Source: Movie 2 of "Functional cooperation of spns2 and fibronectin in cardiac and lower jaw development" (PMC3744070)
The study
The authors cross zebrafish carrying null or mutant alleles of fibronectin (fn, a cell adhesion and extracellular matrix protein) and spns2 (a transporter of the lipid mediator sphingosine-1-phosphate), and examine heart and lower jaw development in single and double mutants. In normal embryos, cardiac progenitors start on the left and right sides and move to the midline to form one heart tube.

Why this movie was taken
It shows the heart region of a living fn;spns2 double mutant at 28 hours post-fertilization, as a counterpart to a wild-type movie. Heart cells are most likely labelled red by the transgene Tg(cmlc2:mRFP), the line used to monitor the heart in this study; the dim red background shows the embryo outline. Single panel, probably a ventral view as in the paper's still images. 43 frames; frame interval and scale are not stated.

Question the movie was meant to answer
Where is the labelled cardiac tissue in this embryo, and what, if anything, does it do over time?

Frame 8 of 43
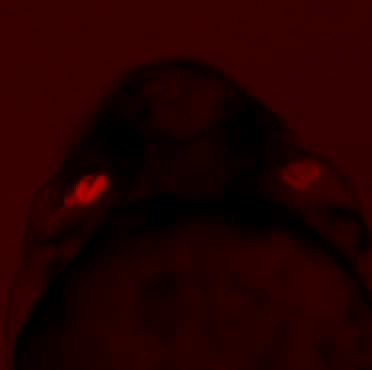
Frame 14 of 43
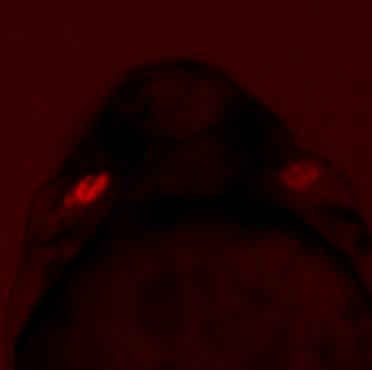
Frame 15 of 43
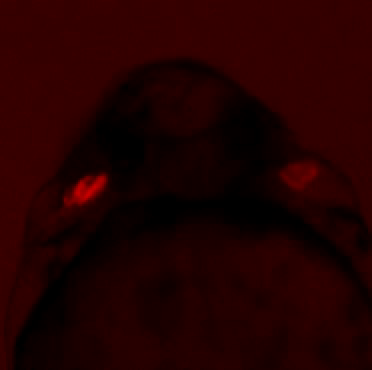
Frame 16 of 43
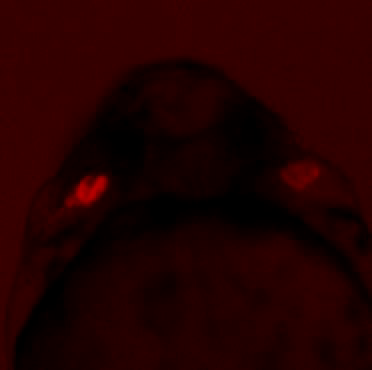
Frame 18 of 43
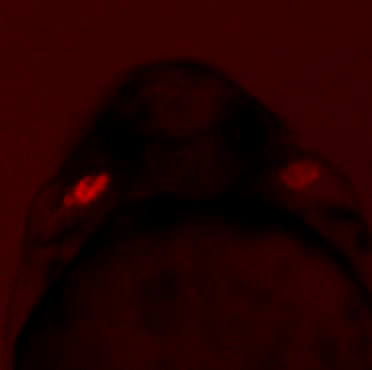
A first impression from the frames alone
The two unfused half-hearts beat at different rates and slip by about one whole beat. Seen: the drawn-out half-heart is rounded at about frames 5, 9, 13, 16, 20, 24, 28, 32, 35, 39 and 43, while the compact one becomes blunt about every 4.2 frames. They narrow at different relative times in the middle of the movie and are matched again as at the start near the end, so one side completes about ten cycles while the other completes about nine. Because the same frames sample both, unequal apparent rates mean they are not driven one-to-one by a common signal. Inference: each side contains its own pacemaking cells. In a normal heart tube the left and right contributions are merged under one leading rhythm, so bifida may reveal the intrinsic rate of each side. The compact side's shape changes are small and near the limit of this blocky video, and aliasing could hide the true rates and which side is faster.

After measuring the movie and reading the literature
Two unfused half-hearts keep different time
In the one zebrafish embryo filmed whose heart formed as two separate halves, the halves beat steadily at two different rates, so that one gained almost a whole beat on the other during the clip.

When the two heart fields of a zebrafish embryo cannot reach the midline, each makes a small heart on its own flank. The source paper says both of these beat in fn;spns2 double mutants and plots only their distance. Do they share a rhythm?

Limits first: this is one embryo, about ten beats, unknown frame interval, and no recording of what paces either heart.

In this embryo they do not share a rhythm. A sinusoid fitted to all pixels gives 0.263 cycles per frame for the image-left half-heart and 0.240 for the image-right one. Bootstrap ranges and the bulk of single-pixel rates do not overlap. The left completes 10.8 beats while the right completes 9.85, and the difference grows steadily to 0.96 beat. The reader's counts are right. The right signal is weaker, and its projected area alone is too noisy to use, but its intensity pattern and width are clear, and unlabelled tissue beside each heart has no peak at either rate. In the one wild-type movie, left, middle and right of the heart share one rate, 0.2675-0.2685.

Sampling is about four frames per beat. If the spectrum is folded, the apparently slower side is the faster; the order of chamber contraction in wild type did not settle this. Folding cannot split one shared rhythm in two, because the same frames sample both hearts, and no splice is visible. Simple driving ratios fail, nearest 22 SE off, and one dropped beat fits far worse than uniform slip (0.28 versus 0.036 cycle). The slip does not depend on relative phase. Simulation shows coupling at 0.3 of the locking threshold or above would usually be seen; weaker coupling would be missed.

So the unlocked beating is seen; separate pacemaking cells on each side are inferred. That bifida reveals an intrinsic left or right rate is not supported.

Independent pacing is expected. Almost all early heart cells are automatic (review passage), and isolated chick fragments beat at their own intervals until joined. The nearest result I opened, in mouse, finds left and right foci of the continuous crescent generally contracting at the same rate, by synchrony or shared intrinsic rate. What is left is a measured unequal pair in one zebrafish. Classical chick and rat double-heart work, recalled but unread, probably described the same thing, so I score this a new case of a known kind. High-speed recording of many double mutants, scored by body side, would test for a bias.

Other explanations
1. Compression or brightness noise: unlabelled tissue has no peak at either rate. <1%.
2. Aliasing of one shared rhythm: impossible if frames show both sides together. A splice of separately timed panels is the only escape: contrast-raised frames show one continuous head and yolk outline, and sharp column steps fall mostly on the 16-pixel block grid, as in wild type. About 1%.
3. One side driving the other at n:m: all ratios up to 4:4 fail under the folds tested; nearest is 1:3, predicting 0.253, 22 SE off. A single dropped beat (10 of 11 conducted) predicts a jump; single-jump rms 0.28 cycle against 0.036 for uniform slip. About 2%.
4. Coupled oscillators outside locking: moderate coupling (0.3 of threshold or more) disfavoured, weak not excluded. A variant of the main reading.
5. Why the rates differ: innate left-right bias, unequal cell number or shape, chamber content, or chance. Cannot be tested with one embryo.

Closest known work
Nearest opened: PMC5059139 (passages). Mouse cardiac crescent, left and right beating foci generally contract at the SAME rate, 'indicative of either synchronization or a shared intrinsic beat rate'; it cites Goss 1952 for suggested pacemaker activity on either side of the midline. Same: beating on both sides before fusion. Differs: mouse, continuous crescent, equal rates. Left as new: a measured unequal rate and slip in one zebrafish with separated hearts.
PMC7552607: chick heart fragments beat autonomously with region-dependent intervals and synchronise when attached; in vitro.
PMC3724881, PMC12563060, PMC7327998, PMC5298878: zebrafish bifida or fusion papers, opened by keyword only; returned passages compare no beat rates.
PMC12863301: zebrafish inflow tract pacemaker. PMC13134431: review, almost all early embryonic heart cells show automaticity.
From memory, unopened lead: DeHaan 1959 (chick cardia bifida and pacemaker function) and Goss 1952 (double rat hearts) probably describe independently beating half-hearts.

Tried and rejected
Projected area as readout: usable left (R2 0.71), too noisy right (0.26). Edge phases and phase-sorted wild-type montage to settle forward versus folded sampling: inconclusive, chamber lag near half a cycle. n:m locking and a single dropped beat: rejected. Phase-dependent slip as a sign of coupling: not found. Splice of two panels: no sign. Movie s4 as control: no labelled heart. Ten title/abstract searches of the open subset found no rate comparison between bifid zebrafish hearts; this does not show that none exists.

